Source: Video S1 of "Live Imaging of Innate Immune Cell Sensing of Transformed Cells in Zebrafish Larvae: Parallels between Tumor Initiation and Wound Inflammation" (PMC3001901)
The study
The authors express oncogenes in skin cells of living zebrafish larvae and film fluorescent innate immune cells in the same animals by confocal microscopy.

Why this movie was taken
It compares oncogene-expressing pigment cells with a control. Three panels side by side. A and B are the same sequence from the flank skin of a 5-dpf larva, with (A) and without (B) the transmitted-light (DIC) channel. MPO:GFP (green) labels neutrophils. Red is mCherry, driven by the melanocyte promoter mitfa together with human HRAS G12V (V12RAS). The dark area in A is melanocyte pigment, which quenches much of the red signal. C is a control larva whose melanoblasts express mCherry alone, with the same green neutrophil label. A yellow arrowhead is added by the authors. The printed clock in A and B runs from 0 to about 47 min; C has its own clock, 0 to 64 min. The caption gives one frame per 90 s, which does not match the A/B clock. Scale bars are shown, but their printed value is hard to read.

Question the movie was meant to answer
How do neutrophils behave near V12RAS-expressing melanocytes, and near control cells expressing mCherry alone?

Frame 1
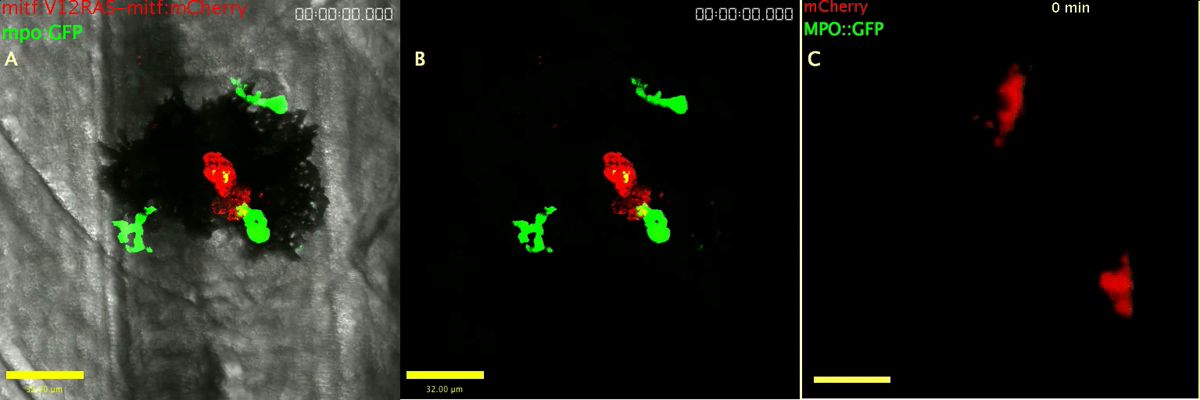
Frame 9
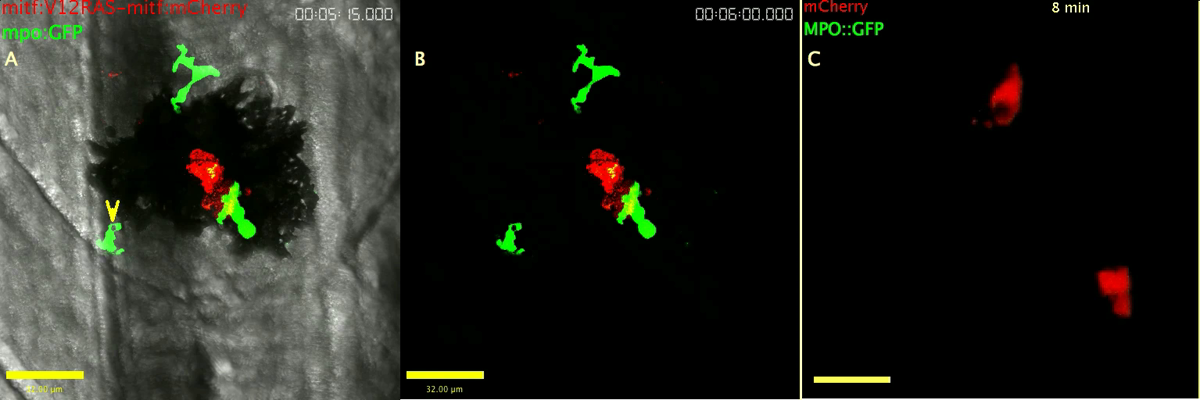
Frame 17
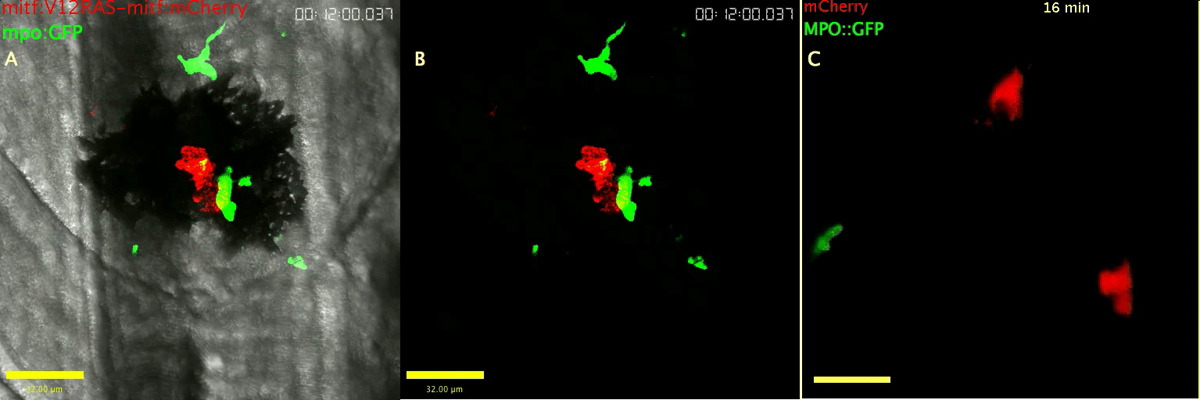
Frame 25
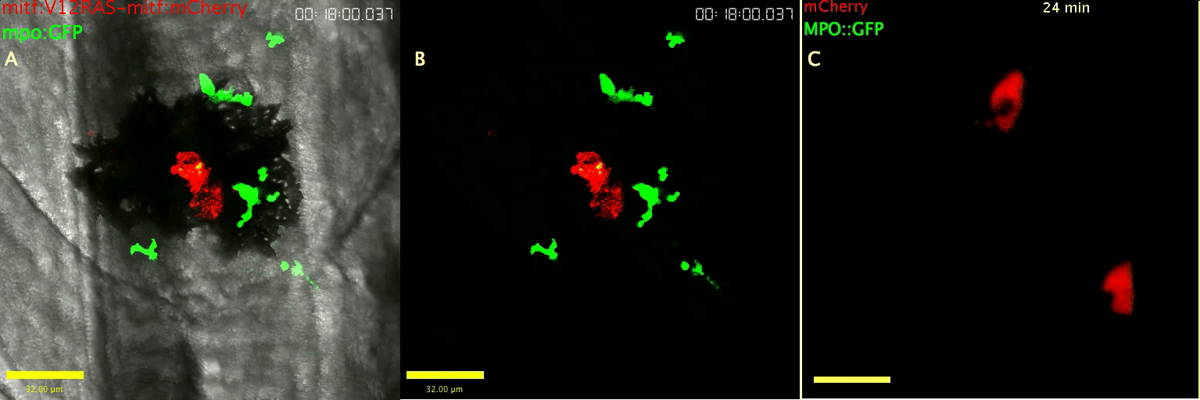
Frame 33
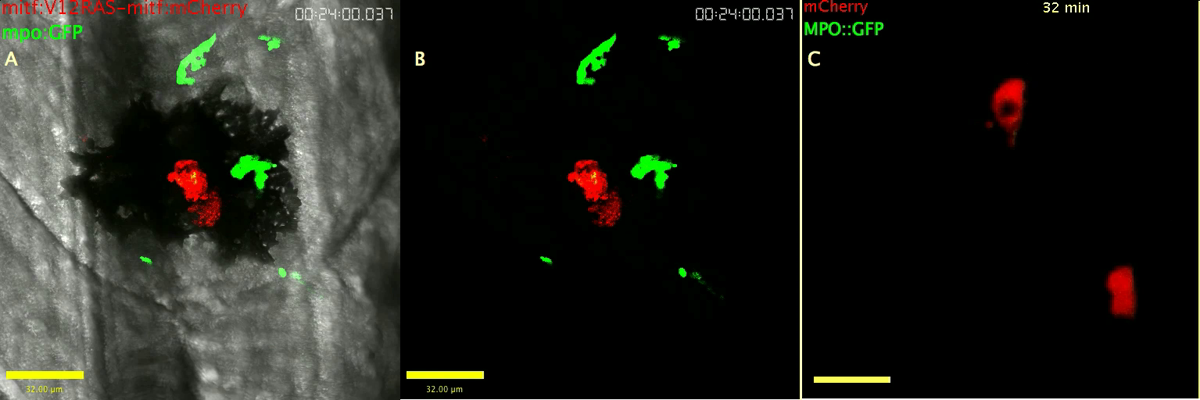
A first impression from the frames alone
A ring at the neutrophil tip becomes an internal hole that looks dark in transmitted light, possibly holding pigment. Seen: the tip touching the pigment edge opens into a ring by frame 4. A round GFP-free hole persists as the visible cell shrinks and draws back (frames 8-11). In frames 10-11 the hole lies over grey tissue away from the pigment, yet looks darker than its surroundings in A. The notes treated its contents as unknown because no mCherry was visible. Established: melanin quenches mCherry, so swallowed pigmented material could be dark and lack mCherry. Inference: this may be uptake of melanosome-bearing melanocyte material. Alternatives are a fluid-filled macropinosome, a curled ruffle, or contrast against bright GFP.

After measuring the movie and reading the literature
Arrowed neutrophil hole is the paper's "black phagosome"
A small hole forms at the tip of one neutrophil and a similar one is later seen inside it; the authors already mark this as an engulfed pigment-cell fragment, but the pixels show it only slightly darker than nearby tissue, so the movie does not show that it holds pigment.

One neutrophil touches the lower-left edge of a V12RAS pigment cell. Its tip makes a small ring, and as the cell withdraws a GFP-free hole is seen in what remains of it. That much is in the pixels: ring in frames 3-4, U in frame 5, ring in frames 6-9, hole in frames 10-11, open notch in frame 12, nothing in frame 13. It is fully enclosed in 4 of the 9 frames 4-12, so a single closed vesicle is inferred, not seen.

The tests that would decide the contents are missing or came out against pigment. There is no z-stack, melanosome label or albino host. No mCherry is detected in the hole, though melanin could quench it. In transmitted light the hole equals tissue in frame 9 (97 vs 97) and is modestly darker in frames 10-12 (56 vs 65, 50 vs 60-70, 53 vs 74), while the ring over real pigment reads about 14. Frames 9 and 11 carry an almost unchanged transmitted image from the frame before, so they are not tests. Of the two fresh readings, frame 10 is ordinary, with 13 of 52 control gaps as dark; frame 12 is low, but the hole is then open. For frame 11's value, 3 of 52 controls are as dark. These control numbers replace an earlier count that included printed letters.

Holes are not special to pigment contact either. Of 27 enclosed GFP holes, 13 are in the upper neutrophil, mostly over grey tissue 27-37 px from pigment. A neutrophil in Video S10 also forms reporter-poor holes where it nibbles V12RAS cells, but only 5 of 29 measured cores hold clearly more V12RASeGFP than their wall.

Uptake of melanocyte material remains the best single reading, at about 45%, because of where and when the ring forms and because the paper's fixed tissue shows mCherry debris inside MPO+ neutrophils (Fig 5G,H). A macropinosome or a gap between lobes each remain at about 25%.

The finding is already printed. The authors' arrowhead follows this ring, and the Video S1 caption calls it an engulfed melanocyte fragment, "later ... seen as a black phagosome inside the neutrophil cell body"; the Results repeat the engulfment claim, Fig 1B(ii) shows the ringed tip, and the correction leaves it in place. What is added is only a caution for this one event: in the distributed movie its blackness is mostly contrast, and pigment content is untested.

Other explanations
1. Fluid-filled macropinosome or empty vacuole, about 25%. For: round, brief, no mCherry, near-tissue brightness; most S10 holes show no cargo either. Against: first seen at the pigment contact; low values in frames 11-12.
2. Curled ruffle or gap between lobes, open to the outside, about 25%. For: U in frame 5, thin or open wall in frames 10 and 12, 13 enclosed gaps in the upper neutrophil. Against: closed outline in frames 7, 8 and 11.
3. Nucleus or GFP-poor organelle, about 5%. Against: about 1.8 um, at a protrusion tip.
Separate question, why it looks black: mostly contrast with saturated GFP and stale DIC; compression alone did not reproduce the residual deficit.

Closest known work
PMC3001901 (source, opened at passages and figures): same cell, same event, same interpretation; the only difference is that the darkness is not measured there. Nothing is left as a new biological claim; what this check adds is a caution about the evidence.
PMC4750939 (correction, opened): claim unchanged.
PMC7226149 (review, opened at passages): neutrophils and macrophages engulf material from pre-neoplastic cells; no such hole in the passages read.
PMC5963855 (opened at passages): neutrophils near oncogene-activated melanocytes; cites the source for phagocytosis by macrophages.
PMC4585460 (opened at passages): same group, neutrophils at pre-neoplastic cells; no pigment uptake in the passages read.
PMC9906876, PMC7461560 (search openings only): melanosome uptake by retinal phagocytes and dermal fibroblasts; other cells.

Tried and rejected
My first control count (88 pits) included panel letters and labels; replaced by 52 text-free pits. A's red channel alone: rejected, because chroma bleed lowers red in a hole. Neighbourhood averages: rejected, because bright muscle edge and black pigment lie close. Panel misalignment and simulated compression do not explain the hole. S10 as firm support: weakened, since most of its holes show no V12RASeGFP. The raw hole list of a check (157) was also mostly text; 27 remain.

